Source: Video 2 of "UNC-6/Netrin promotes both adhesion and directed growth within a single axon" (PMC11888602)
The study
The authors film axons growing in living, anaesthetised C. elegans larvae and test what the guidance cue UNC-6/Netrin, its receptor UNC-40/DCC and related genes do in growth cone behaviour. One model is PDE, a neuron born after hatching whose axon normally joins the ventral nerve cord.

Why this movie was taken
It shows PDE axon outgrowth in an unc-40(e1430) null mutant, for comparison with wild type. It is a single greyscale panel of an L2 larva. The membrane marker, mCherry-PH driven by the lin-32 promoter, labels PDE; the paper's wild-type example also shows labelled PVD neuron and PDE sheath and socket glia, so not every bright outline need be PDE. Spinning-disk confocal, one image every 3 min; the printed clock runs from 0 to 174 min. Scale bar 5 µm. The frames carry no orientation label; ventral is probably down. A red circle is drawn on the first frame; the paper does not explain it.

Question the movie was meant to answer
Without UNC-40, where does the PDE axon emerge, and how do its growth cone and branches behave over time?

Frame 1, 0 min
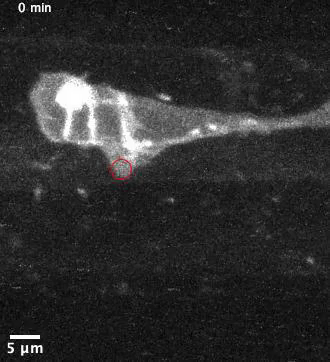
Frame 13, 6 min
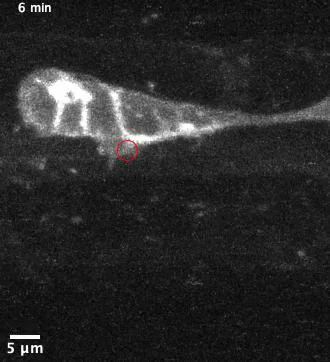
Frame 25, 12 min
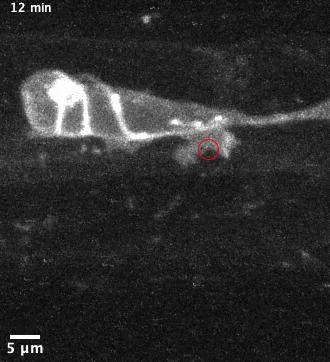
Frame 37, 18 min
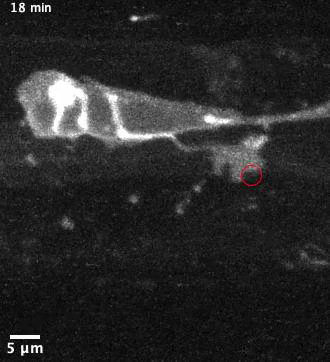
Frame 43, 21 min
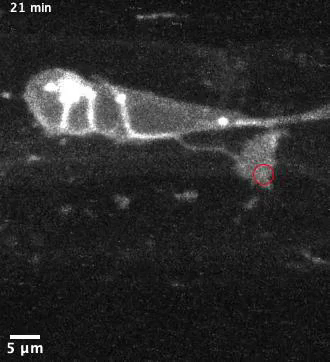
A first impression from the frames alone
The neighbour's process already exists before the axon leaves, and the axon appears to be captured along it. Seen: the tapering cell has a long process at 0 min, when no free axon is visible. Its ventral border becomes bright for about 15 µm by 3 min, an outgrowth appears at the far part of that stretch at 6-9 min, and a shaft peels off by 15-18 min. According to the notes, the wild-type film shows a cell in this place making such a process only after the PDE axon has left. Inference: PDE outgrowth may be late relative to its neighbour without UNC-40, so the axon meets an adhesive longitudinal track and exits displaced. The exit defect could then be partly one of timing and neighbour adhesion. One animal of each genotype may just differ in stage.

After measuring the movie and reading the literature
Mutant axon leaves from beneath a neighbouring neuron
In the single filmed worm lacking UNC-40, the axon appears to run about 13 micrometres along the underside of a neighbouring nerve cell before peeling away, but no other animal examined (0 of 7) did this, so an early neighbour process is not shown to cause the misplaced exit.

First, what cannot be tested. All cells share one colour and the film is a single greyscale view, so cell identity, true contact and cause are inferred. This is one film of one unc-40 animal.

What is seen. At 0 min the tapering cell, probably PVD, already has a long process. The axon has probably also begun: a broad ventral lamella, marked by the authors' red circle, lies under the junction of that cell and its neighbour. The first reader left this out. After drift correction it shrinks from 27 to 6 square micrometres by 12 min, while an outgrowth about 12 micrometres farther along rises from 0 to 28. The neighbour's ventral border is bright for about 13 micrometres. At 15 min a shaft peels away and the distal border's extra brightness falls from 1.7-2.5 (3-12 min) to 0.7-0.9. The likely reading is that the axon lay along that border.

What speaks against it. The border is already bright at 0-3 min, when the lamella is largest, so the film does not show a failed first exit followed by a second. The distal signal rises again later, in several frames with visible bright puncta, which I did not mask. Bright proximal border could be two touching membranes.

What it means. Growth along the neighbour repeats in 0 of 6 animals in five other films and not in the second unc-40 animal, in Figure 2A. The proposed cause, a late axon captured by an early PVD process, is not supported as a general account. The wild-type film does have axon first, PVD later, as do unc-6, madd-2 and one rescue film. But so does the Figure 2A unc-40 animal, and the unc-40 exits point both anterior and posterior, while PVD lies on one side. In unc-6; slt-1 a PVD process is present, yet outgrowth is on the far side. In slt-1 the axon is misdirected around the posterior neighbour. In these cases a misplaced exit needed neither an early PVD process nor PVD's side.

Best account, about 60%: this animal is one instance of the known scattered exit, in which the axon happened to run along an elongated neighbour. Stage or chance may explain the order.

Print. The source paper reports and plots non-ventral exit in unc-40. Outgrowth switching sides is known in HSN. Only the path along the neighbour is left as new, in one animal. Two-colour films of many unc-40 animals would settle it.

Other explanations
(1) Lateness plus neighbour capture causes the unc-40 exit defect: about 5% as a general cause. For: here PVD is elongated at axon exit, while in 1 wild-type film the axon leaves at 9-12 min and the PVD process is clear only later (pointed about 57-75 min, clear at 114 min). Against: the Figure 2A unc-40 axon is out at 0 min with no long neighbour process visible through 72 min (4 stills); the unc-40 rose plot has both an anterior and a posterior lobe; in 1 unc-6; slt-1 animal a PVD process is present by about 42 min but outgrowth is on the far side; in 1 slt-1 animal the axon is misdirected around the posterior neighbour, probably socket glia.
(2) Growth on epidermal basal lamina or any nearby surface, with no specific PVD adhesion: not separable from the best explanation in a single projection.
(3) The bright border is the neighbour's own membrane, or two-membrane overlap and puncta, not the axon: about 15%. The timing of the distal fall with the peeling shaft speaks against it; later rebounds with puncta show the measure is not specific.
(4) Chance or stage of this one animal explains the order: about 50%, compatible with the best explanation. Clock zero is arbitrary, and PVD onset precedes the film.

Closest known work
Nearest: PMC11888602 (opened by passages and figures): same movie and the displaced exit, as angles. Left as new: only the path along the neighbour and the shrinking ventral lamella, in one animal. PMC3863414 (opened by passages): HSN outgrowth switches among anterior, posterior and ventral sides, more slowly, in Wnt/PCP mutants; different neuron, UNC-40 present, no neighbour track. PMC4198195 (opened by passages): UNC-40 and SAX-3 set directional bias in HSN and AVM; different neurons. PMC3343084 (opened by passages): PDE pathfinding in Rac/TIAM-1 young adults; no timing or PVD contact in the passages read. Searches on PDE along PVD and PVD/PDE order gave no matching title or opening.

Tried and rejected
My first reading, that the ventral lamella failed and growth then moved along the neighbour, was dropped: the border is bright before the lamella shrinks. Fixed-window lamella areas were confounded by drift and replaced. Later distal brightness was rejected because of unmasked puncta. Delay relative to PVD cannot be measured: arbitrary clock zero, PVD onset before the film, one animal. PVD order in other films was judged by eye, with cell identity taken from position. PVD as the general guide for displaced exit was rejected.

